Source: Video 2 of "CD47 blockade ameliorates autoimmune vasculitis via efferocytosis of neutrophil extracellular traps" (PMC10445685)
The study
The authors ask whether the surface protein CD47, a "don't eat me" signal, affects how macrophages clear dying neutrophils and neutrophil extracellular traps (NETs). They use patient kidney tissue, cultured human cells and a mouse model.

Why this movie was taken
It is one of five time-lapse movies (Videos 2-6) of the neutrophil uptake assay. Neutrophils from healthy donors are labelled with CMFDA (green); M1-type macrophages grown from human blood monocytes are labelled with the membrane dye PKH26 (red). About 100,000 neutrophils were added to 20,000 macrophages per well. The five conditions are nonstimulated neutrophils, apoptotic neutrophils, ANCA-induced NETs, and NETs pretreated with control antibody or anti-CD47 antibody. By the order of listing this is probably the nonstimulated condition, but no label in the frames confirms it. Single panel. Images were taken every 7 min from the start of coculture; the printed clock (h:min:s) runs from 0:00:00 to 1:03:00. No scale bar is visible.

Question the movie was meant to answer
Do the red macrophages take up green neutrophils during the first hour of coculture, and if so, how many and when?

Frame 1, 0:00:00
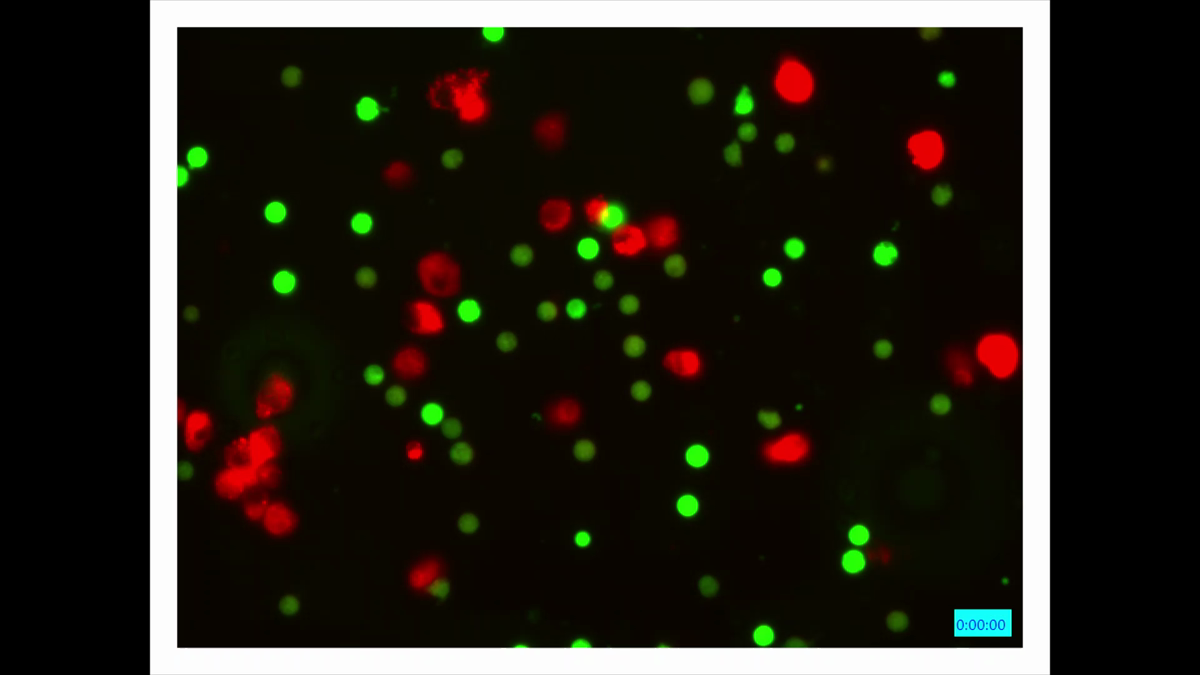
Two human cell types share this well: neutrophils, which carry CMFDA trapped in their cytoplasm by esterases and thiols, and monocyte-derived M1-type macrophages, whose membranes hold PKH26. From other work, a macrophage engulfs a dying neutrophil when it recognises "eat me" signals such as exposed phosphatidylserine. CD47 on the target opposes this by engaging SIRPα on the macrophage, which recruits SHP phosphatases and restrains the actomyosin machinery of the phagocytic cup. The assay asks whether that balance permits uptake; if these neutrophils are nonstimulated, as is probable, little would be expected.

At the start, the two populations are mixed but mostly separate. Most neutrophils are smooth, compact spheres without the spread form of crawling cells; a few have a small projection or tapered outline, and no extended NET-like material is evident. They fall into bright and dim CMFDA groups, probably through uneven loading or dye loss, so dimness alone does not mean death. The macrophages are larger and mostly rounded, some clustered, and one has a ragged, granular PKH26-rich margin.

A few pairs touch, and one bright neutrophil overlaps a macrophage in the central group. In projection this could be contact, overlap or early uptake, so it is the baseline to follow, not a counted event.

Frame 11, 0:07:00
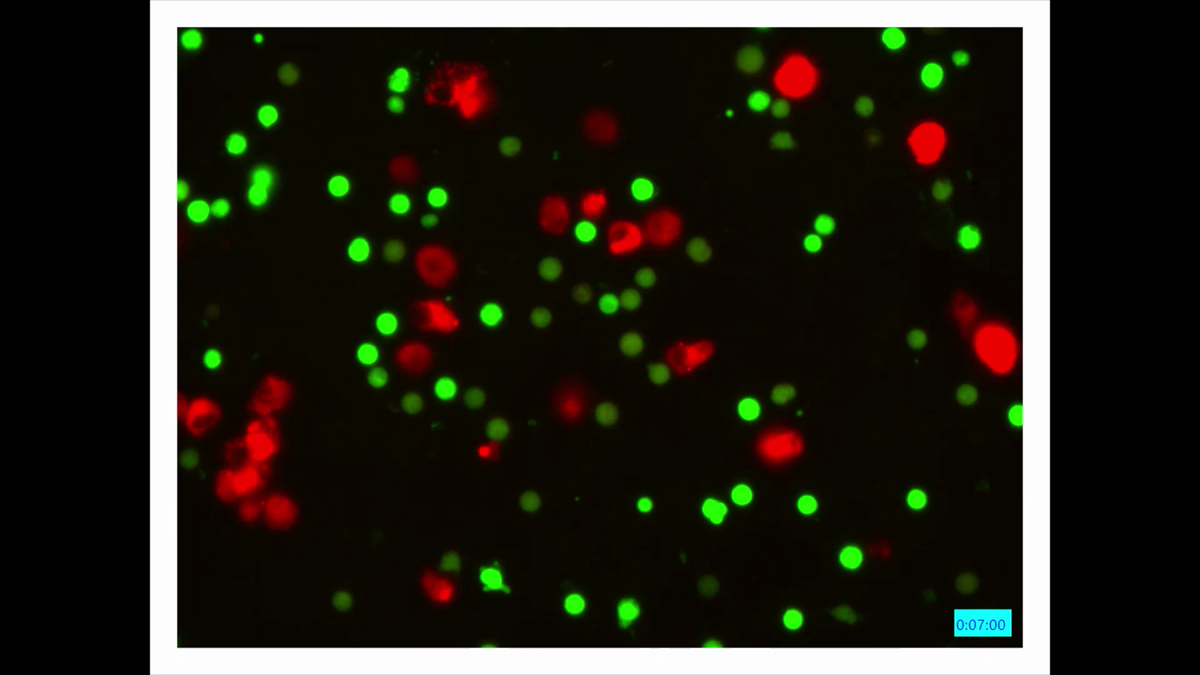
The macrophages have not visibly taken up any neutrophil in the first seven minutes. The one candidate, the bright neutrophil overlapping a macrophage in the central group, is no longer there: that macrophage now carries no CMFDA signal, and a free, round neutrophil lies nearby, probably the same cell. The overlap was therefore most likely loose contact or projection; a firmly tethered or enclosed cell should have stayed with its macrophage.

The macrophages largely hold their positions, as adherent cells would, while many neutrophils shift and more bright ones enter the field. Settling and fluid drift probably explain much of this, since a small PKH26-positive body also travels far and most neutrophils remain round. A few neutrophils have irregular projections, which could be early polarisation or surface damage.

Two macrophages have become more elongated or pointed, suggesting active cytoskeletal remodelling, but neither encloses a neutrophil. Their dark interiors lack CMFDA, so they are not evidence of ingested cells.

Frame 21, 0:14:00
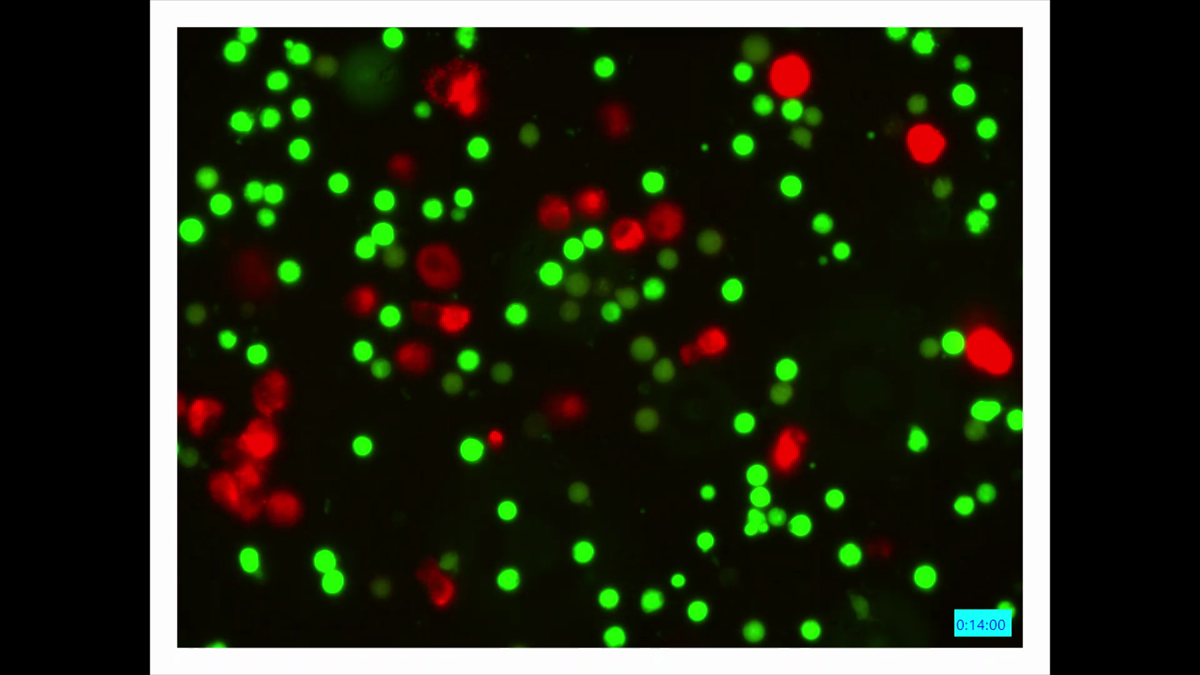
The macrophages still show no clear uptake at 14 minutes, even though they now meet far more potential targets. Bright neutrophils in view have roughly doubled, mostly by settling from suspension: one is a broad, blurred disc, probably still sinking. Division cannot explain the rise, since mature neutrophils do not divide.

Contact is more frequent but has not led to engulfment. A bright neutrophil lies against the large macrophage at the field's edge, yet it stays round and outside, with no PKH26-rich membrane closing around it.

The macrophages are not inert. One has changed from a compact wedge to a rounded body with a small trailing lobe, and another has lengthened in a new direction, so active cortical remodelling is likely, though rolling could contribute. Some are probably not firmly attached, because PKH26-positive cells have also newly appeared; my earlier description of them as adherent was too general.

The small clumps are neutrophils touching each other, not being ingested.

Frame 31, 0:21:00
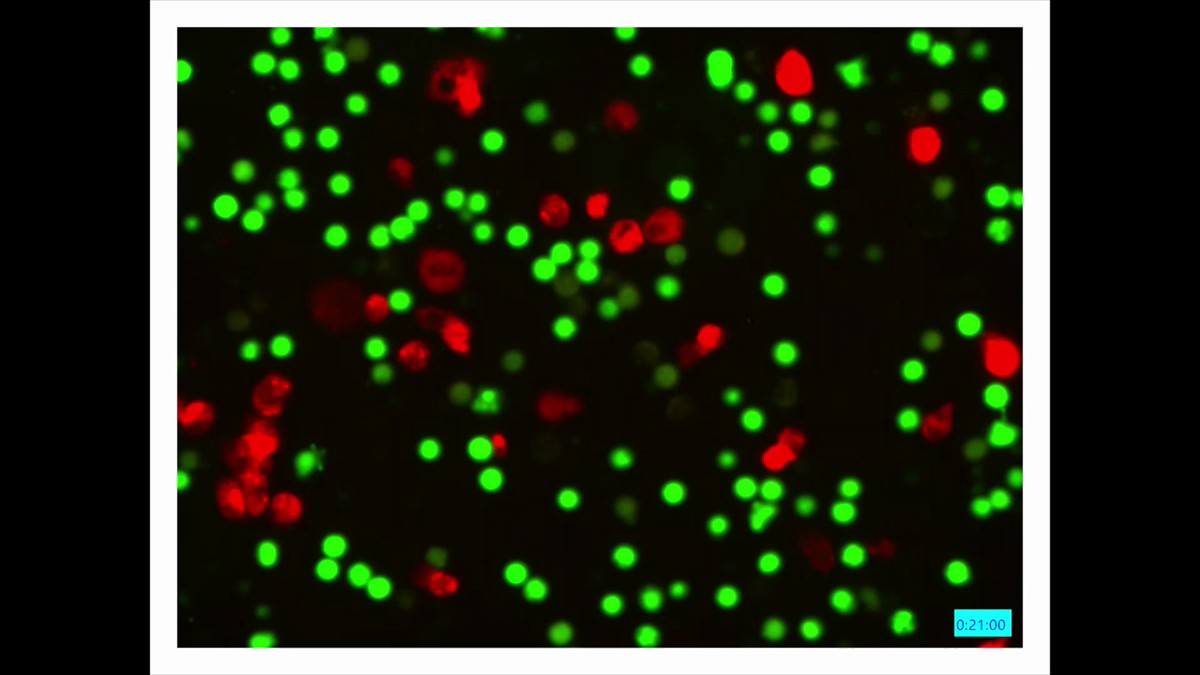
The macrophages have still completed no clear uptake at 21 minutes, and the contacts mostly look too weak to hold a target. Many bright neutrophils have shifted together in roughly the same direction while most macrophages kept their places. This fits passive drift of loosely attached cells better than independent crawling. The neutrophil that lay against the large macrophage near the field's edge now appears separated from it, and another has arrived on its lower side. Other pairs touch, but no PKH26-rich cup surrounds a neutrophil.

A few neutrophils do look different: one has a fringe of projections, another is lumpy, and a thin strand joins two neighbours. Activation and adhesion, early damage or clumping are all possible; CMFDA cannot identify NET DNA.

Several macrophages have changed outline, so they are probably still remodelling. Their PKH26 now looks more granular, perhaps from dye in internalised membrane, though sharper focus contributes. The dark hollow in the ragged macrophage contains no CMFDA, so it is not evidence of uptake.

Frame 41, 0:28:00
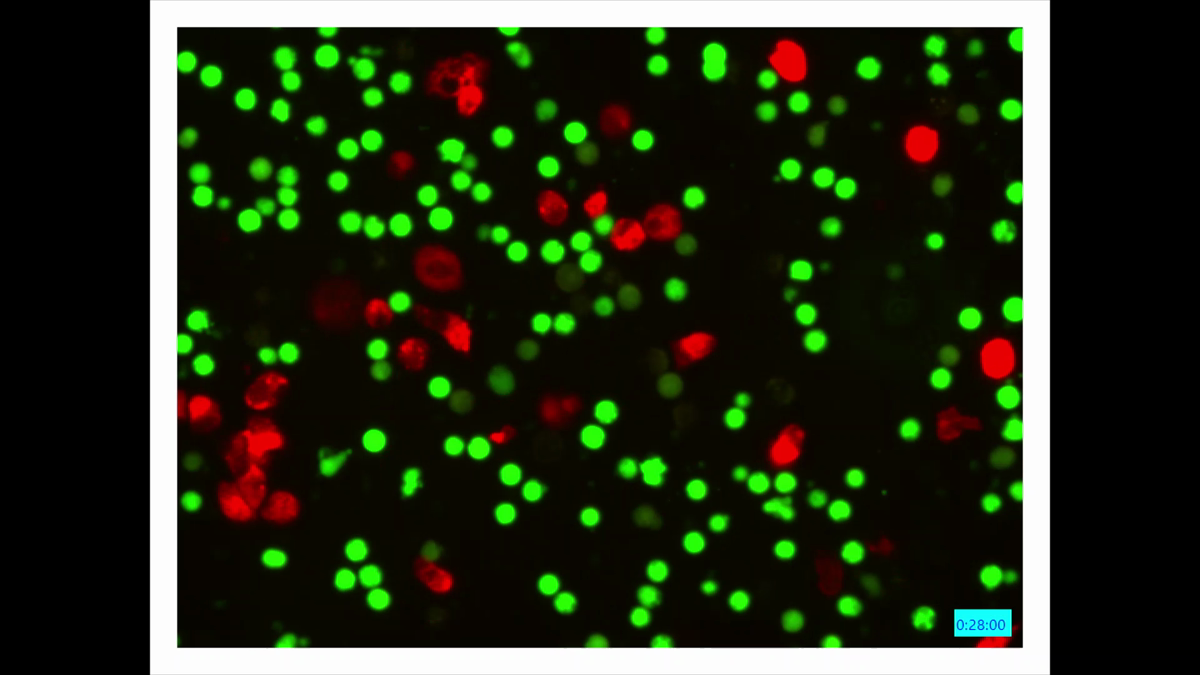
The macrophages still show no clear uptake at 28 minutes, but not every contact is weak. Some groups of bright neutrophils drift again, while one beside a macrophage in the left-central group stays put, as does another beside a small PKH26-positive body. This suggests some adhesion; both remain round and outside. A newly arrived neutrophil touches the central macrophages, worth following but without a visible cup.

The macrophages are reshaping: two bilobed bodies have become more compact, and another has extended a narrow process. Actomyosin contraction and protrusion probably drive this, without capturing a target.

Several neutrophils now look lobed or carry short projections, and one clump has rearranged. Activation, early blebbing or aggregation could explain this; CMFDA alone cannot separate them.

The dim cells are about as wide as the bright neutrophils and clearly smaller than most macrophages, so dim neutrophils fit better than poorly PKH26-labelled macrophages. Small autofluorescent mononuclear cells carried over with the macrophage culture remain possible.

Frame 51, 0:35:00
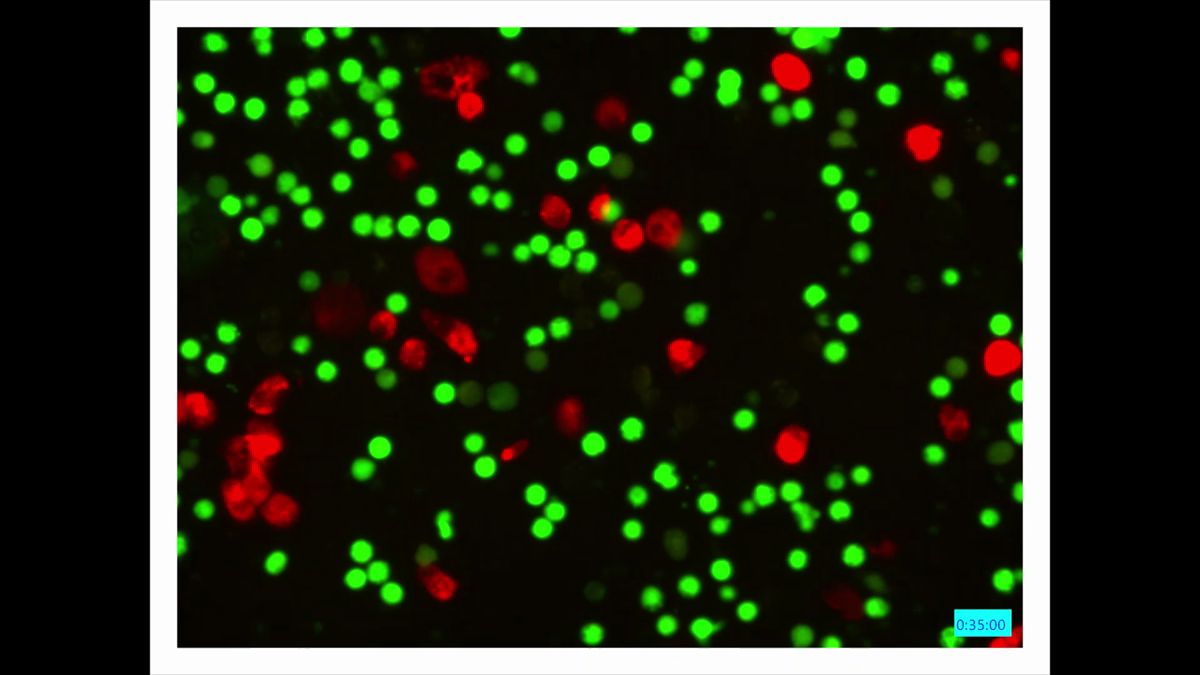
One macrophage in the central group again overlaps a bright neutrophil, to about the extent seen at the start, so it is an uptake candidate but not yet a counted event. The neutrophil I flagged beside this group appears to have moved against the small macrophage, and its CMFDA now overlaps PKH26 along one side. A forming phagocytic cup could produce this, but so could one cell lying partly over the other. Most of the neutrophil is still outside and no PKH26-rich rim surrounds it; the overlap seen at the start came apart within seven minutes. A neighbouring macrophage overlaps a dim CMFDA-positive cell only at its edge, which is equally ambiguous.

Stable contact alone does not trigger uptake here: the neutrophil beside the left-central macrophage is still round and outside after another seven minutes.

The macrophages keep remodelling. One has withdrawn its narrow process and another has gone from bilobed to compact, probably through cortical contraction. Many neutrophils keep drifting, and one clump moves together, suggesting neutrophil–neutrophil adhesion.

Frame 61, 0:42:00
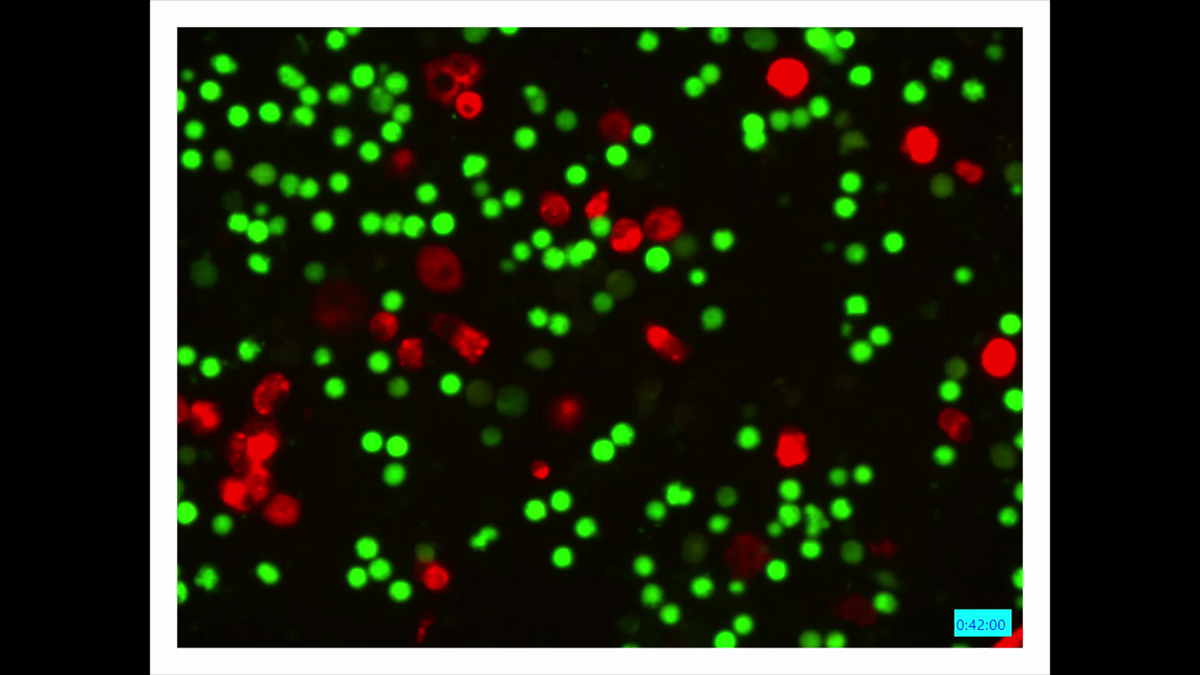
The macrophages have still completed no clear uptake at 42 minutes, and the central candidate has come apart. The small macrophage no longer overlaps CMFDA beyond a line of contact, and an intact, round neutrophil, probably the same one, lies just below it. The earlier overlap was therefore more likely projection or brief contact than a cup that went on to close. Its neighbour also looks separate from the dim cell at its edge, and the neutrophil beside the left-central macrophage remains outside.

A neutrophil in the lower part of the field has changed more than any macrophage. It was among the brightest seven minutes ago and, in the same place, has lost more than half its CMFDA signal while neighbours stay bright. Bleaching would affect neighbours too, so its membrane has probably become leaky. No macrophage touches it, so this is not uptake.

The macrophages can change shape: one near the centre has shifted and lengthened into a bright, rounded end with a dimmer tail, suggesting polarisation, without a neutrophil in its grasp. The hollow in the ragged upper macrophage has been there since the start, and its rounded neighbour's since about 0:28. Nuclei or vacuoles are likely; without CMFDA they do not count as neutrophil uptake.

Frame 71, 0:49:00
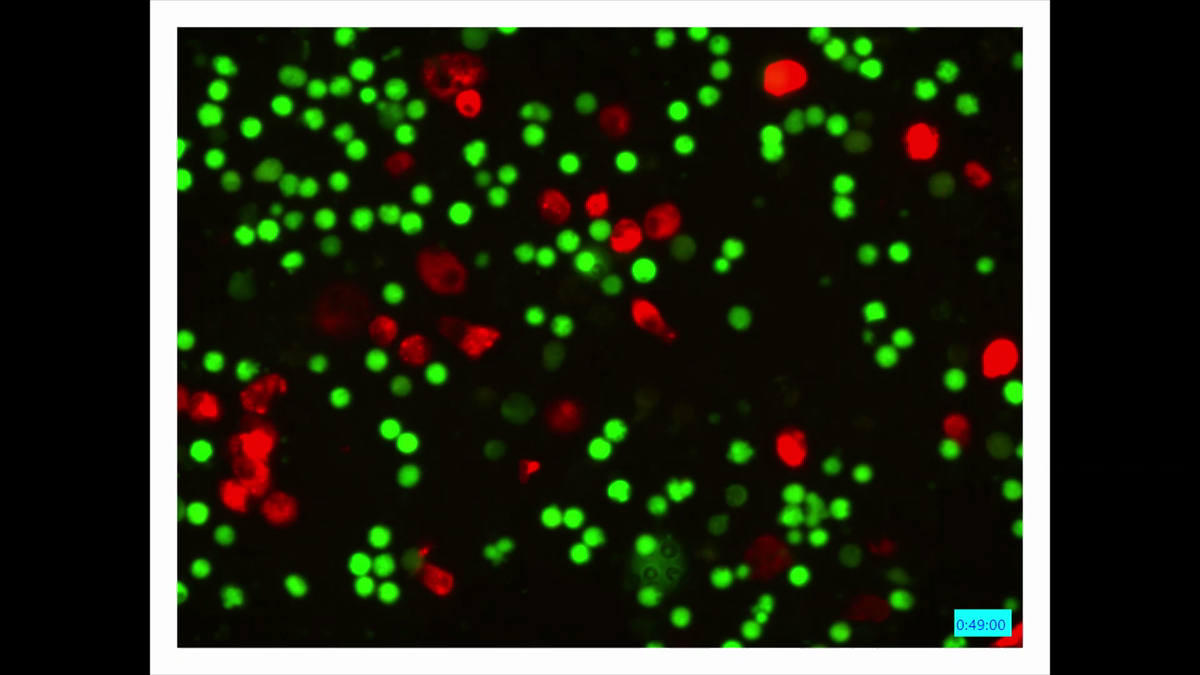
One macrophage overlaps CMFDA in a new place at 49 minutes: the large rounded cell in the upper part of the field carries a faint, smooth CMFDA signal over about half its area, absent seven minutes ago. Ingested material could look like this, but so could a dim cell or defocused one lying over it. There is no distinct bright body and no PKH26-rich rim around one, so I do not count it.

Some neutrophils are failing. The one that dimmed abruptly has lost about half its remaining signal without moving far, and a few other pale, disc-like cells lie near it, fitting progressive loss of membrane integrity. Two hazy CMFDA patches with dark rings have also appeared, one below the central macrophages and a larger one among the lower neutrophils. The larger is more than twice a neutrophil's width, so an out-of-focus body above the layer or released material is as likely as one spread cell. CMFDA cannot show whether NET DNA is present.

The neutrophil beside the central macrophages has stayed while others shift, so it is probably weakly tethered, yet it remains round and outside. Near the right edge, a neutrophil meets the lower side of a macrophage without a surrounding PKH26-rich rim. The elongated macrophage near the centre has narrowed its tail to a point, probably through polarised actomyosin activity.

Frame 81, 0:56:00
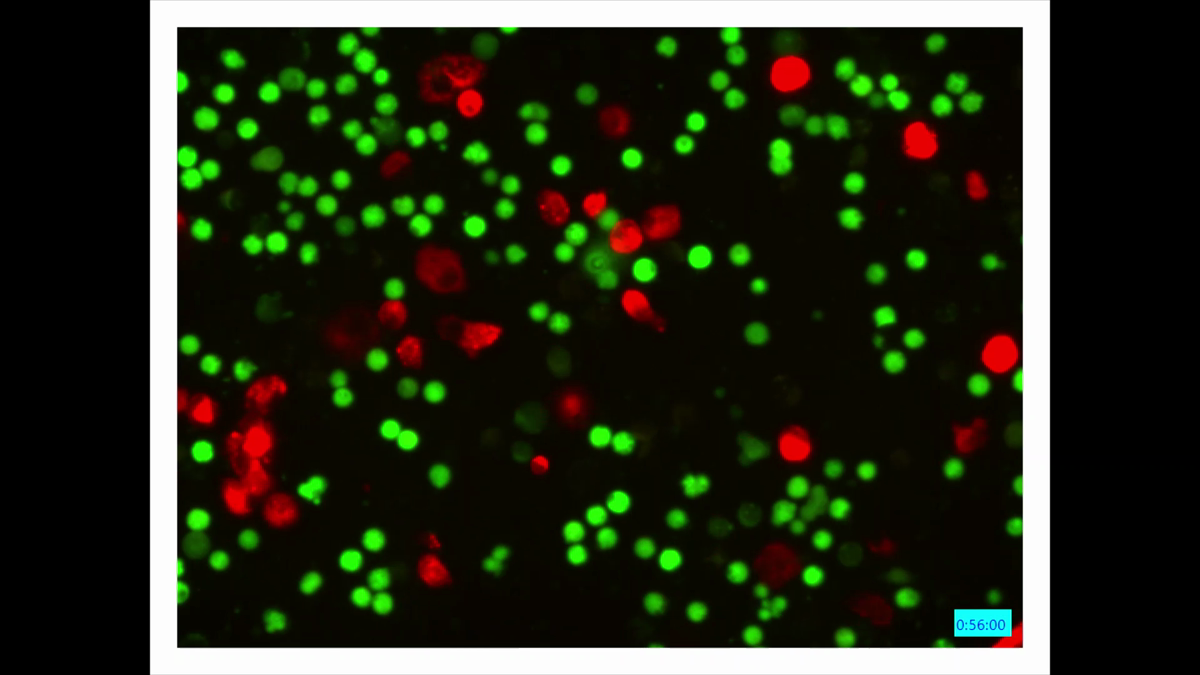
The macrophages still show no clear uptake at 56 minutes, and two more overlaps or contacts have failed. The large upper macrophage has lost its faint CMFDA signal, and a dim, broad CMFDA-positive body now lies just above it, so the earlier overlap was probably that cell passing over or under it. Near the right edge, the neutrophil under a macrophage is separate and round, while the macrophage has become ragged and angular, probably remodelling its cortex. The neutrophil beside the central macrophages now sits in the gap between two of them and is dimmer by about a fifth, more than most others, but it has no PKH26-rich rim.

More neutrophils are losing their contents without being eaten. One in the lower right has gone from bright and compact to pale, broad and angular in seven minutes, and a lobed group has smoothed out as it faded. The cell that dimmed first is now a faint, wider disc. Loss of dye with widening fits membrane failure, with swelling or flattening; the trigger is not visible.

The larger hazy patch has gone, so drifting or out-of-focus material is more likely than a neutrophil leaking in place. The one by the central macrophages has spread and begins to overlap the nearest macrophage's edge. A damaged cell or a defocused one above the layer could explain it. Most other neutrophils remain compact.

